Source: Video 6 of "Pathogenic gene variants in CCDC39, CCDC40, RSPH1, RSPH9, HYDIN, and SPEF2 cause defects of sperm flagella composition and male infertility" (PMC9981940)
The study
The authors examine semen from men with primary ciliary dyskinesia or sperm tail abnormalities who carry variants in genes for parts of the axoneme, the microtubule core shared by motile cilia and sperm flagella. They use semen analysis, high-speed video, immunofluorescence and electron microscopy.

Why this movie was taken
It shows sperm of individual OP-2491 II1, who has primary ciliary dyskinesia and a homozygous missense variant in RSPH9, c.244T>C (p.Trp82Arg). RSPH9 is a radial spoke head protein known from respiratory cilia. About 10 µl of liquefied ejaculate was filmed at 37 °C with a 20x or 40x objective (which one is not stated). Single grey-scale panel of transmitted light, with no fluorescent marker; brightness is optical contrast only. No clock or scale bar is visible; frame interval and pixel size are not given.

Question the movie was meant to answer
How, if at all, do the sperm and their flagella move in a man with this RSPH9 variant?

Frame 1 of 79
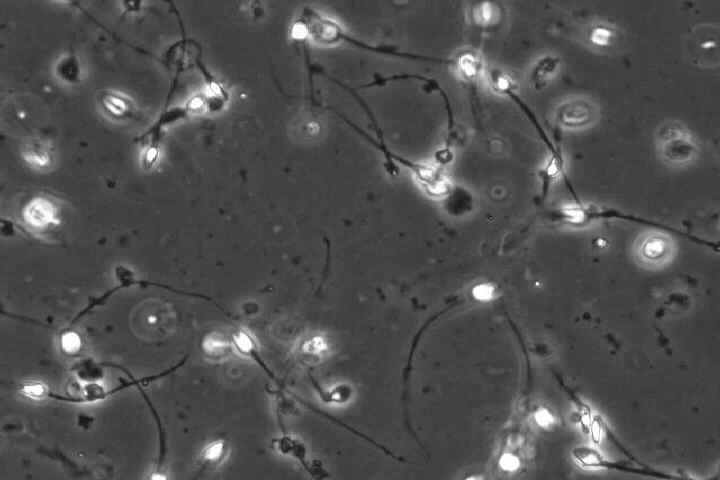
This is human ejaculate, in which each sperm carries a condensed nucleus in its head, mitochondria in the midpiece and a long flagellum built around a 9+2 axoneme. Normally, dynein arms use ATP to slide neighbouring doublet microtubules, and bends travel from the neck toward the tip, pushing the cell head-first. Radial spokes link the doublets to the central pair and help decide which dyneins pull and when. RSPH9 sits in the spoke head. In airway cilia, its loss is known to disturb the central pair and alter the beat; the movie asks whether p.Trp82Arg also cripples the flagellum, where spoke composition may differ.

These sperm have assembled flagella, many of them many head-lengths long, so the variant has not abolished tail building. The tails rest in straight lines or shallow arcs, while a few look short or sharply bent. Several cells lie head to head or with crossed tails, and rounded bodies and debris cling to some flagella, probably by sticking or agglutination. Some apparent shortening could simply be a tail leaving the focal plane. Phase contrast cannot show the spokes, and one still cannot separate a paralysed flagellum from one caught mid-beat, so motility remains open.

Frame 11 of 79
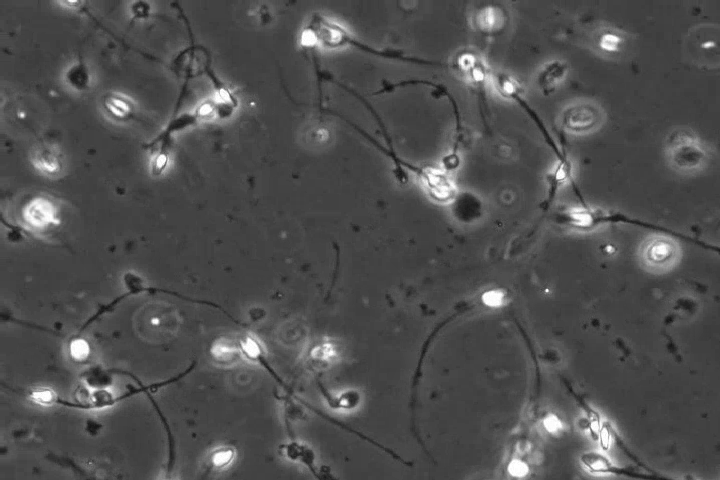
The flagella show no sign of beating: each tail that can be followed keeps its curve, with no bend travelling from neck to tip, while its cell is carried along. Sperm heads, tails, a detached tail-like filament and loose debris mostly shift the same way by similar amounts, so flow is moving them. A few defocused round bodies shift little or not at all, which suggests that fluid is moving past objects at other depths or stuck to the glass, rather than the stage sliding. One small round body separates from the sperm head it overlapped, probably through this uneven flow.

A normal human flagellum beats roughly 10 to 20 times a second, so unchanging shapes across the field point towards paralysis. Faulty spoke heads could leave the dyneins without the switching signals that build a bend. The frame rate is unknown, so a slow or intermittent beat remains possible, and dead or energy-depleted sperm would look the same.

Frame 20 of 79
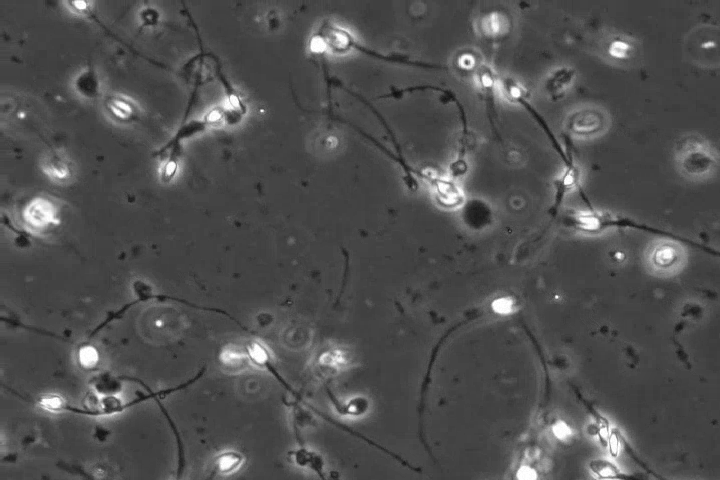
The flagella still generate no visible bend, and their cells go on drifting passively. Sperm whose heads point in different directions are carried broadly the same way, most by nearly the same small distance and one tangled group by about a third less, which swimming cells would not do. Bodies stuck along the long arched tail serve as landmarks: they keep their places along the curve without swinging sideways, and the heads do not yaw as they would if the neck were bending. The thin distal tails hold their arcs too, so even weak or twitching beats are not evident at this sampling.

The cluster around the looped tail travels as a unit, supporting adhesion in at least some groups. Elsewhere, contact is not bonding: the round body beside one sperm head is left further behind, and that same head slowly closes on the next sperm, which is slowed within the tangled group. Uneven flow explains this smooth approach better than swimming, because the approaching cell's tail does not bend.

The axonemes probably fail to turn dynein force into alternating bends, as a radial-spoke defect could cause, but the movie cannot separate this from lost ATP or cell death; a viability test would.

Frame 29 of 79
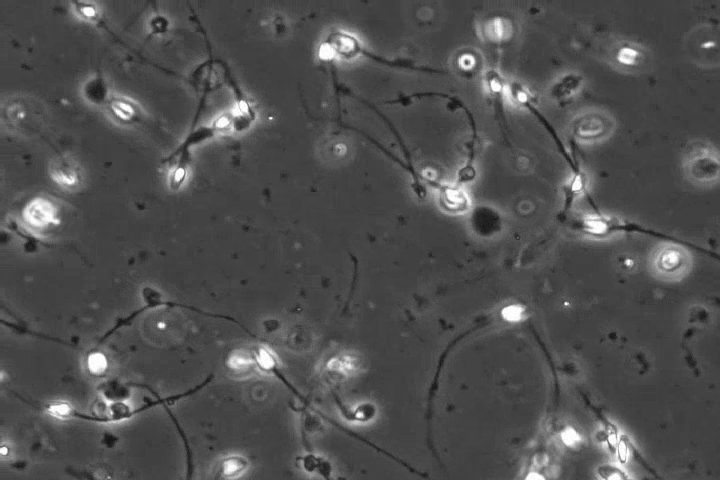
The flagella remain still, and closely spaced frames now make a missed beat less likely. The tails keep the same curves through neighbouring frames, and the heads advance steadily in a shared direction without the side-to-side yaw of a beating tail. A beat could hide only by matching the sampling in every cell, which is implausible.

The sperm joined by crossed tails keep their angles at the contact points, so no tail tugs on its partner. This also argues against adhesion simply holding back active flagella, since a tethered but working tail usually still bends along its free length. A large round cell, probably a leukocyte or shed germ cell, stays put while a dark body and tail beside it slide past, again fitting flow past an attached cell.

The arcs may be held by passive stiffness or by dyneins locked in place. Faulty spoke signalling could explain the paralysis, but so could lost ATP or cell death.

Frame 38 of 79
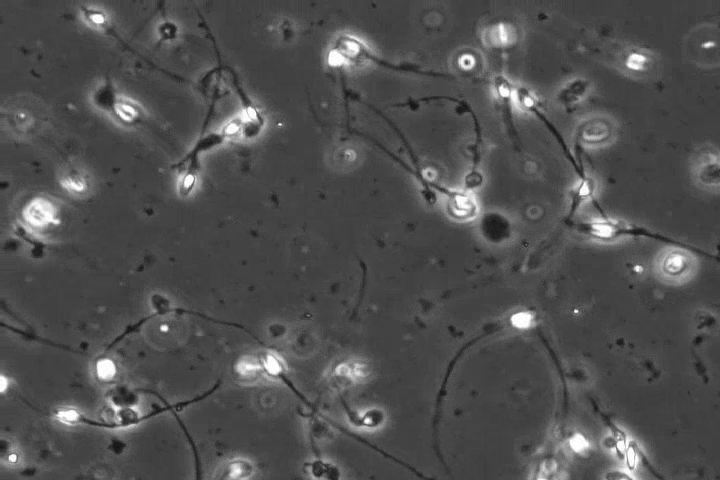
The axonemes still produce no bending, so this interval extends the immotility without changing the picture. The headless, tail-like filament is a useful internal control: it travels about as far, and in the same direction, as the intact sperm and nearby loose debris, so the intact cells add no detectable propulsion of their own. The hooked and looped tails neither straighten nor tighten, and the long arched tail keeps its curve while passing a defocused round body that creeps the same way at about a third of its speed.

One sperm head lags behind the dark body beside it, probably because it lies in slower fluid or touches the glass; its tail shows no active pull.

The lack of even local twitching fits dyneins that are inactive or unable to coordinate sliding. A spoke-head defect could do this, but lost ATP or cell death remains equally compatible with these frames.

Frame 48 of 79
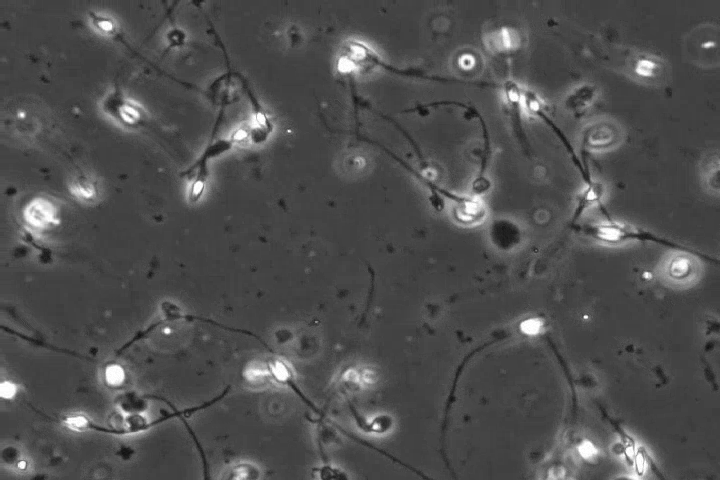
The flagella still build no bends, and their cells drift at a steady pace without the surges or head yaw that power strokes would cause. One head with two tails, either a double-tailed sperm or two overlapping cells, is informative: the tails keep both their curves and the angle between them, so neither axoneme visibly works against the other.

The slow sperm head noted earlier again moves much less than the dark body beside it, which now overlaps it more closely. That weakens any firm attachment between them and fits a head slowed by the glass or by slower fluid; its tail contributes no visible stroke.

In airway cilia, spoke-head defects often leave some movement, such as a rotating or uncoordinated beat. The stillness here is more complete, so these longer flagella probably either depend more heavily on spoke signalling or belong partly to dead or ATP-depleted cells.

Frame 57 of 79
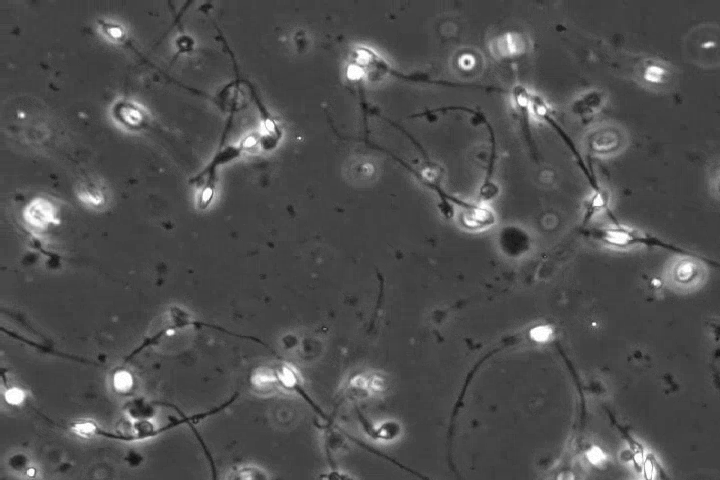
The axonemes still generate no bend, and passive drift accounts for all the movement. The two tails crossing below the arched flagellum keep their curves and crossing angle as they drift, and the hooked tail neither opens nor tightens. The slow sperm head settles one earlier question: the dark body beside it has now moved onto the head's outline without dragging or turning it, so they are probably at different depths and not attached.

Spoke composition offers one possible explanation for such complete stillness. RSPH4A, the airway spoke-head protein, is barely expressed in the testis, where RSPH6A may take its place (PMC7256033), although one man with an RSPH4A variant also had poorly motile sperm (PMC9257073). RSPH9 is a spoke-head protein in sperm as well (PMC10721216). Mice lacking RSPH6A build abnormal flagella (PMC7609874). Many tails here are long, so if p.Trp82Arg is responsible, it probably disrupts spoke signalling more than tail assembly. Cell death or ATP loss still cannot be excluded.

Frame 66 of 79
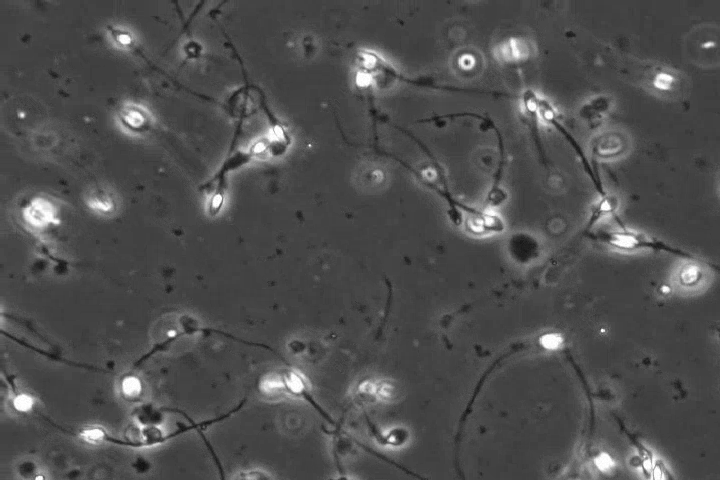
The axonemes still make no bend, and fluid flow remains enough to explain all the motion. Intact sperm, the headless filament and loose debris move together by nearly the same step, while the hooked tail and the wide arc behind the right-hand sperm keep their curvature. At this scale viscosity stops a cell from coasting, so even a single stroke should show at once as a local shift or head turn, and none appears.

The arched flagellum separates real attachment from overlap. Its dark body travels with it and keeps its place along the tail, so it is probably stuck there. The small bright spot beside it, with its defocused ring, creeps the same way at only a fraction of that speed while the tail slides past it, so it belongs to another object at a different depth, in slower fluid.

The unchanging shapes again fit dyneins that cannot produce coordinated sliding, probably through faulty spoke heads. Supplying ATP to demembranated sperm would test energy loss against an axonemal fault.

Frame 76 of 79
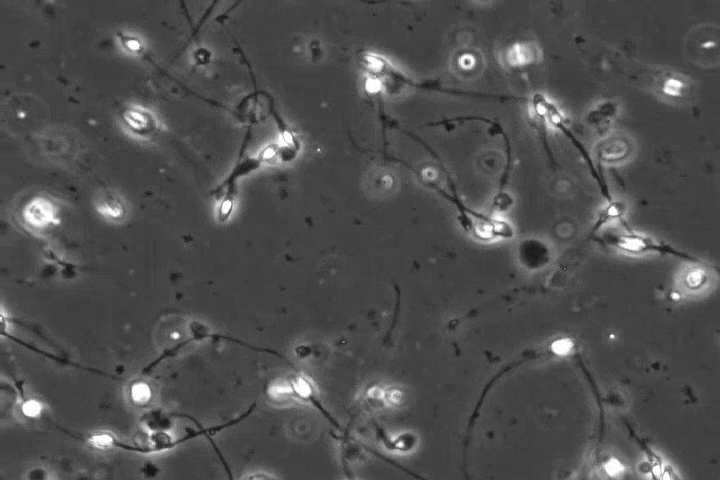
The axonemes remain immotile to almost the end of the recording, producing neither a travelling bend nor a local twitch. The sperm near the arched flagellum, the headless filament and free debris drift the same way by similar steps, while the crossed, arched and hooked tails keep their curves. The whole field jerks back and forth around frames 69 to 72, but the attached round cell jerks with it and settles in its old place, so this is a knock to the microscope or stage, not a stroke by any cell.

The bright spot with its defocused ring still moves at under half the speed of the arched tail. The slow sperm head, blurred into a rounder shape when the dark body overlapped it, regains its elongated, two-striped outline as that body slides across. The head therefore has not rolled or changed form, and the two were never bonded; its faint tail shows no stroke.

Assembled but motionless flagella fit spokes that cannot coordinate dynein in a man with p.Trp82Arg. The movie alone cannot prove that cause, since death or ATP loss would look the same.

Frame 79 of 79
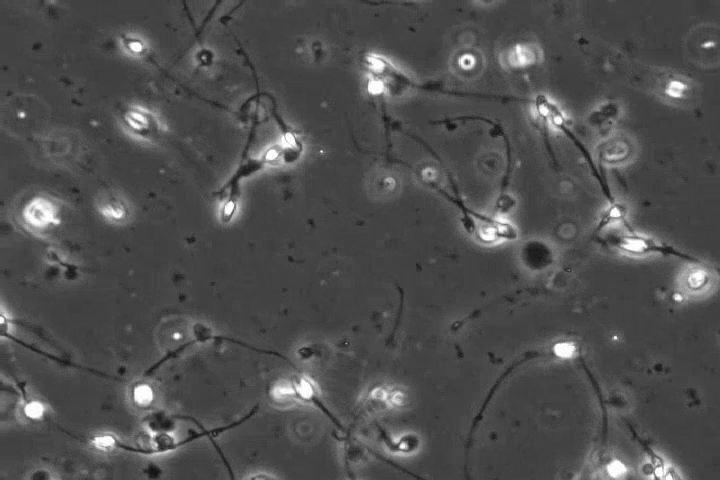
The sperm end the recording as they began it, with assembled flagella that produce no visible bend and cells that are only carried by the fluid. Over these last frames the intact sperm, the headless filament, the large dark round body and loose debris all take the same small, steady step, while the crossed, hooked and arched tails hold their curves. The attached round cell and the defocused ringed body near the crossed tails stay put as neighbours slide past.

So the answer to the movie's question is that no swimming or beating is seen in this field. Such sperm could not swim through the female tract. If p.Trp82Arg is responsible, the defective spoke heads probably leave dynein without the control needed to turn sliding into bends. Viability and ATP reactivation tests would still be needed to exclude death or energy loss, and the unknown frame rate limits any claim about the recording's duration.

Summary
A sperm swims when axonemal dyneins slide doublet microtubules in a switching pattern that radial spokes and the central pair help control, sending bends from neck to tip. In this man the flagella are assembled, many of them long, yet none visibly beats between frames 1 and 79 (no real times are available). Tails that can be followed in frames 1, 20, 48, 66 and 79 keep their arcs and hooks, with only slow, one-way tilts of a few degrees that uneven flow can explain.

The cells move only by being carried. Most intact sperm, a headless tail-like filament and loose debris drift together by similar steps, whichever way the heads point. One tangled group moves about a third less, a few objects creep at about a third of the drift speed, and an attached round cell and some defocused bodies stay put, as expected of flow that differs with depth or near glass. Those differences separated some apparent contacts as overlap and made two neighbouring heads slowly converge, while at least one cluster stayed joined. Faulty spoke heads probably leave dynein uncoordinated, but the movie shows the immotility, not its cause.

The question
The sperm do not swim, and their flagella show no beat, twitch or side-to-side head yaw in this field. The movie answers the "how do they move" part clearly at this sampling: consecutive frames show shared drift with fixed tail shapes, and the headless filament moves about as far as most intact cells (frames 38, 66 and 79). The one jerk, around frames 69 to 72, also moves the attached round cell, so it is mechanical. Another movie of the study (Video 1) shows swimming sperm whose tails change shape between neighbouring frames, so beating is easy to see when present, although its frame rate may differ.

It answers the link to RSPH9 only partly. Immotility fits p.Trp82Arg disrupting spoke control, and sperm motility defects have been reported in other men with RSPH9 variants (PMC7256033), but death or ATP loss would look the same, and this movie has no control sample. Unknown frame rate and one field also limit the claim. Vital staining and ATP reactivation of demembranated sperm would help.

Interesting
1. Some sperm remain joined at heads or crossed tails throughout the drift, such as the cluster around the looped tail, whereas two neighbouring heads roughly halve the gap between them without any tail beat. Antisperm antibodies, mucus or sticky dying membranes could cause the joining, and slower flow around the tangled group the approach. I am confident the looped-tail cluster travels together, but unsure it is bonded. Immunobead testing, vital staining and gentle shear would help.

2. Tail form varies: many tails are long, one is tightly hooked, and one head appears to carry two, which tilt together by a few degrees. This could reflect uneven assembly, osmotic damage or, for the pair, overlapping cells. I am confident about the hook, but not about the double tail. Tubulin staining with length measurements, focus series and electron microscopy could decide.

3. Rounded bodies keep their places along the arched flagellum, and large round cells lie among the sperm. The bodies may be adherent debris or retained cytoplasm; the cells may be leukocytes or shed germ cells. Attachment is fairly certain for the bodies on the tail, identity is not. CD45 or peroxidase staining, germ-cell markers and electron microscopy would distinguish them.

